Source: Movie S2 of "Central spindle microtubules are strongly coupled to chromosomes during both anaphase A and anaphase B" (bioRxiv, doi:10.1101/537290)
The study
The authors examine microtubules lying between the separating chromosomes during anaphase, in human mitotic spindles and in C. elegans mitotic and female meiotic spindles. They use live imaging, marking of microtubules, laser cutting and electron tomography to ask how these microtubules relate to chromosome movement.

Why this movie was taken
It is the laser-cutting experiment in human cells. It shows one otherwise untreated U2OS cell expressing GFP::CENP-A (green, marks kinetochores on the chromosomes) and mCherry::tubulin (magenta, marks spindle microtubules). A femtosecond near-infrared laser cuts a plane about 12 µm long and 6 µm deep, perpendicular to the spindle axis, between the two chromosome sets; such cuts were made 30-60 s after anaphase onset and take a few seconds. Single panel, spinning disk confocal, middle plane of three planes 1 µm apart. The printed clock runs from -6 to 60 s, with the ablation at 0 s; 34 frames, which works out at about 2 s apart. Image size 23 x 19 µm; no scale bar stated.

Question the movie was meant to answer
What, if anything, happens to the chromosomes and the spindle microtubules after the microtubules between the chromosomes are cut, and when?

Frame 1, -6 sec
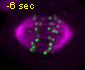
This U2OS cell is in early anaphase: cohesin has been cleaved, and the sister chromatids are moving apart as two sets. GFP::CENP-A, the centromeric histone under each kinetochore, shows the sisters as two ragged rows roughly 4 µm apart, still well short of poles about 13 µm apart. mCherry::tubulin is densest at the poles, where microtubules converge, and along the fibres running toward the kinetochores. Between the rows tubulin is much sparser, but a few thin strands span the gap along the spindle axis; these are the interpolar, or bridging, microtubules. The chromosome arms are unlabelled and probably trail into this same gap.

Two movements normally separate sisters. In anaphase A, kinetochore fibres shorten as tubulin is lost from their ends; in anaphase B, the poles move apart. In human cells, antiparallel midzone microtubules, crosslinked by PRC1 and slid by kinesins, are thought to push outward, while cortical dynein can pull on astral microtubules.

In six seconds the laser will sever the midzone. If pulling from outside dominates, the chromosomes should keep separating, perhaps faster; if the midzone pushes or transmits force, they should slow, stop or recoil. For now the spindle is intact, with both halves still connected.

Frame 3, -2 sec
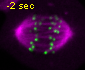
The intact spindle is still driving the sisters apart, giving the pre-cut baseline. Over 4 s, GFP::CENP-A kinetochores in both rows move poleward, by about 0.2 µm in one set and nearer 0.3 µm in the other. The gap widens by roughly half a micrometre, about 0.13 µm/s, though this rate rests on only two steps. Each row largely keeps its ragged shape, so its chromosomes advance together.

One set gains on a nearly stationary pole, as expected if its kinetochore fibres are shortening (anaphase A). On the other side, the pole also shifts outward by about 0.2 µm, so spindle elongation (anaphase B) probably contributes there; drift or tilt could mimic so small a shift.

mCherry::tubulin strands still span the widening gap. The microtubules or their overlaps must therefore be accommodating the separation, probably by sliding, growth or both. This does not yet show whether they push.

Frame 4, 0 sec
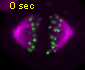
The laser has now cut the interpolar microtubules in this plane, yet the chromosome sets do not recoil toward each other. The mCherry::tubulin strands are gone from a band about 2.7 µm wide right across the spindle. The band lies close to one chromosome set; on the other side, short stubs of tubulin about 1-2 µm long still project past the kinetochores, probably the pole-side remnants of cut microtubules. Bleaching alone could darken this band, so lasting severing needs the next frames. Tubulin remains dense behind the kinetochores, and CENP-A stays bright, so the half-spindles are largely spared.

The rows are about 0.5-0.7 µm further apart than before the cut, and the poles about 0.4-0.5 µm, mostly through one pole's movement, so each half-spindle travels largely as a unit. Opposite ends of the two rows shift most, indicating slight rotation of the whole spindle, which makes these distances uncertain.

The step is about as large as that over the previous 4 s. Because cutting takes a few seconds, it may simply be anaphase continuing until the last microtubules were severed. A brief release of tension, if the midzone had been holding back outward pulling, would look similar. Microtubules outside the plane may survive.

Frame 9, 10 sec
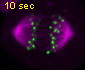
Chromosome separation has stopped since the cut, so the half-spindles are not being pulled freely apart. The GFP::CENP-A rows gain about 0.2 µm in the first 2 s, then essentially nothing up to 10 s, against about 0.13 µm/s before the cut; some kinetochores move slightly poleward and others slightly back. The poles do not part and may come marginally closer, and kinetochore-to-pole distance hardly shortens. Both anaphase B and anaphase A therefore appear to halt or slow sharply, although the kinetochore fibres look intact. A midzone that merely braked outward pulling would have let the halves keep moving, so that idea now looks weak.

The stall suggests that the midzone normally pushes on or transmits force to the half-spindles and chromosomes, and supports real severing over bleaching alone. General laser damage could also slow movement. The absence of recoil suggests little stored inward tension, or enough drag to resist it.

The tubulin-free band keeps its width for about 6 s, then narrows from both edges as faint mCherry::tubulin wisps extend from the chromosome sets, and is about half as wide by 10 s. Probably cut or newly made microtubules are growing back into the gap, though unbleached tubulin could contribute. Tubulin in mid-gap is still only about a third of its pre-cut level.

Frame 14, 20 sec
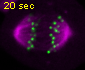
The severed spindle remains largely stalled, with only a slight, uneven gain in chromosome separation. The GFP::CENP-A rows part by about 0.2 µm, roughly 0.02 µm/s, essentially all of it after about 14 s. Most comes from about half the tracked kinetochores in one set creeping poleward by 0.3-0.4 µm, while their neighbours and the opposite set barely move.

The poles do not move apart; they come about 0.2-0.4 µm closer, mainly because one pole moves inward toward kinetochores that stay where they are, though tilt out of focus could do this. Kinetochore-to-pole distance therefore shrinks slightly on both sides, so kinetochore fibres are probably still shortening slowly. Where that side's chromosomes do not advance, the shortening may be drawing the pole in. Anaphase B remains arrested: outward pulling on the poles, if present, is not enough to elongate the cut spindle.

Meanwhile, the tubulin-free band has closed. Faint mCherry::tubulin strands arc along the edges of the gap and a weak haze with short strands fills its centre, at about 40% of the pre-cut level. Microtubules are probably rebuilding, but they may still be too few, or too poorly crosslinked, to restore normal separation. General laser damage remains possible.

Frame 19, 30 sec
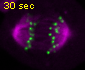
Chromosome separation is picking up again as microtubules once more span the space between the sets. The GFP::CENP-A rows part by roughly half a micrometre in 10 s, about 0.05 µm/s, somewhat under half the pre-cut rate. The gain builds gradually. Seen within the cell it comes almost entirely from one set, whose kinetochores all move poleward, while the other set barely advances overall, with some members creeping poleward and others slipping back.

Both poles, however, shift toward the advancing side by about 0.2-0.3 µm, so the whole spindle is moving that way. Measured against its own pole, each set has come closer by a similar 0.2 µm or so. Pole separation grows by only about 0.1 µm. Kinetochore fibres are therefore probably shortening slowly on both sides, with at most weak spindle elongation.

The total mCherry::tubulin in mid-gap rises only slightly, to nearly half its pre-cut level, but thin strands now run from one set to the other through the centre as well as along the edges. Their return alongside faster separation fits a restored mechanical link and argues against lasting laser damage, but this is correlation: gradual recovery of the kinetochore fibres could look similar.

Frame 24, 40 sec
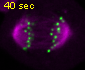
Both chromosome sets are now visibly moving poleward, and separation has partly recovered. The GFP::CENP-A rows part by roughly 0.7 µm in 10 s, about 0.07 µm/s, up from 0.05 and more than half the pre-cut 0.13. The set that had barely advanced overall now moves from the start of this interval, by about 0.3 µm, and the other by about 0.4 µm. Gains remain uneven between chromosomes.

The poles part by at most 0.1 µm or so, and most of the motion shortens the kinetochore-to-pole distance, by about 0.3 µm on each side. Anaphase A has therefore recovered more clearly than anaphase B, probably through tubulin loss from kinetochore-fibre ends.

mCherry::tubulin strands still bridge the widening gap, and its centre gains tubulin so that the middle now reaches a little over half the pre-cut level. Keeping a longer gap filled means that microtubules must be growing, sliding or both. Perhaps this rebuilt midzone supports chromosome motion even before it can elongate the spindle, but recovering kinetochore fibres alone could look similar.

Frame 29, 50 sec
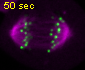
Spindle elongation has now resumed, so anaphase B is recovering after anaphase A. For the first 4 s the poles stay at the same spacing while the chromosomes gain about 0.4 µm on them; from about 44 s the poles part, by 0.5-0.6 µm by 50 s, and the chromosomes' further 0.4-0.5 µm is carried by the half-spindles. GFP::CENP-A rows separate by about 0.85 µm over the 10 s, or 0.08 µm/s, roughly two-thirds of the pre-cut rate.

Nearly all the motion is on one side, where kinetochores advance by about 0.9 µm and the pole by about 0.5 µm; the opposite half-spindle stays roughly in place. Movement of the whole spindle through the cell could create that asymmetry, but not the wider spacing.

mCherry::tubulin strands run from one chromosome set to the other, but the total tubulin in mid-gap is no longer rising, at a little over half its pre-cut level. Elongation therefore returns without a further gain in tubulin there. Better crosslinking or longer antiparallel overlaps may be what the rebuilt midzone needed before sliding could push the half-spindles apart, although this label cannot show that and cortical pulling could contribute.

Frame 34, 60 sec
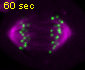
The rebuilt spindle continues to elongate. The GFP::CENP-A rows separate by about 0.6 µm in 10 s, or 0.06 µm/s, about half the pre-cut rate. One half-spindle still contributes most, its kinetochores and pole moving outward together by about 0.5 µm. The other set gains only about 0.1 µm, unevenly and mainly near the end, so its contribution is uncertain. The poles part by 0.5-0.6 µm, so this is chiefly anaphase B with little further anaphase A. The rows also share a small sideways shift, and kinetochores brighten at one end, suggesting that the whole spindle is drifting and rolling through focus.

Thin mCherry::tubulin strands still cross a gap now more than 8 µm wide. Mid-gap tubulin thins slightly as the gap lengthens, as expected if the strands are sliding apart; growth probably helps them keep spanning it.

Across the movie, cutting stopped separation, and both movements revived after interpolar microtubules returned. That supports a midzone that pushes half-spindles and chromosomes apart, rather than merely braking outward pulling. In this single cell, without a cut made elsewhere, transient laser damage cannot be excluded.

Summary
In this early-anaphase U2OS spindle, kinetochore fibres carry sister chromosomes toward the poles (anaphase A) while the poles part (anaphase B); interpolar microtubules link the two halves. Before the cut (-6 to -2 s), the CENP-A rows separated at about 0.13 µm/s, with tubulin strands spanning the gap. At 0 s those strands vanished from a band 2.7 µm wide, and the sets were somewhat further apart rather than recoiling. From about 2 to 14 s separation stopped, then crept at about 0.03 µm/s to 20 s, while the poles came 0.2-0.4 µm closer. Tubulin grew back into the band from about 6-8 s, closed it by 20 s and levelled off at about half its pre-cut amount by 40 s. Chromosome motion recovered to 0.05 µm/s over 20-30 s and 0.07 µm/s over 30-40 s, mostly by approach to the poles. Pole separation resumed clearly from about 44 s, leaving the sets more than 8 µm apart. The midzone therefore probably pushes on the half-spindles and chromosomes, with cortical pulling too weak here to replace it.

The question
Cutting the interpolar microtubules halts chromosome separation and spindle elongation within about 2 s, without chromosome recoil. Chromosome motion returns from about 15-30 s, after microtubules have begun refilling the gap, and clear pole separation only after 44 s; separation stays at half to two-thirds of the pre-cut rate. The movie answers what happens, and when, clearly for this cell: compare -6, 2 and 14 s for the loss and stall, then 40 and 60 s for recovery. An uncut U2OS cell in the study's photoconversion movie goes from about 4 to 9 µm in 50 s, so a stall is not simply part of anaphase. The movie answers why only partly. The recovery supports a pushing midzone, as does work in human RPE-1 cells, where removing PRC1 and inhibiting EG5 prevented spindle elongation but only slowed anaphase A (PMC8098747). But there is no off-target cut here, so transient laser damage remains possible. Microtubules outside the plane may have survived, and bleaching may exaggerate the tubulin loss.

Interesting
1. One pole moves inward, mostly between 10 and 20 s, while its kinetochores barely move. Kinetochore fibres may keep shortening without outward support, drawing the pole toward the chromosomes instead. Low confidence, since tilt could mimic it. Three-dimensional pole tracking and tubulin photomarks on the fibres would test this.

2. The cut band stays open for about 6 s, then closes from both edges, and elongation resumes only after mid-gap tubulin has stopped rising. Regrowth of cut ends, augmin-dependent branching or nucleation near chromatin could supply the microtubules, and crosslinking may be what delays pushing. The timing is clear; the source and the delay's cause are guesses. EB3 comets after cutting, with and without augmin, would show where growth begins, and PRC1 imaging would show when antiparallel overlaps re-form.

3. One half-spindle does most of the moving within the cell after 20 s, yet between 20 and 40 s each set approaches its own pole by a similar amount. The spindle as a whole may be migrating, or elongation may be one-sided after 44 s. A bright cytoplasmic particle stays in place meanwhile, so stage drift is unlikely. Kinetochores within a set also advance unevenly, perhaps because of chromosome drag or surviving bridging fibres. Moderate confidence for the uneven advance, lower for one-sided elongation. Repeated cuts with cortical markers and full-volume tracking would test it.

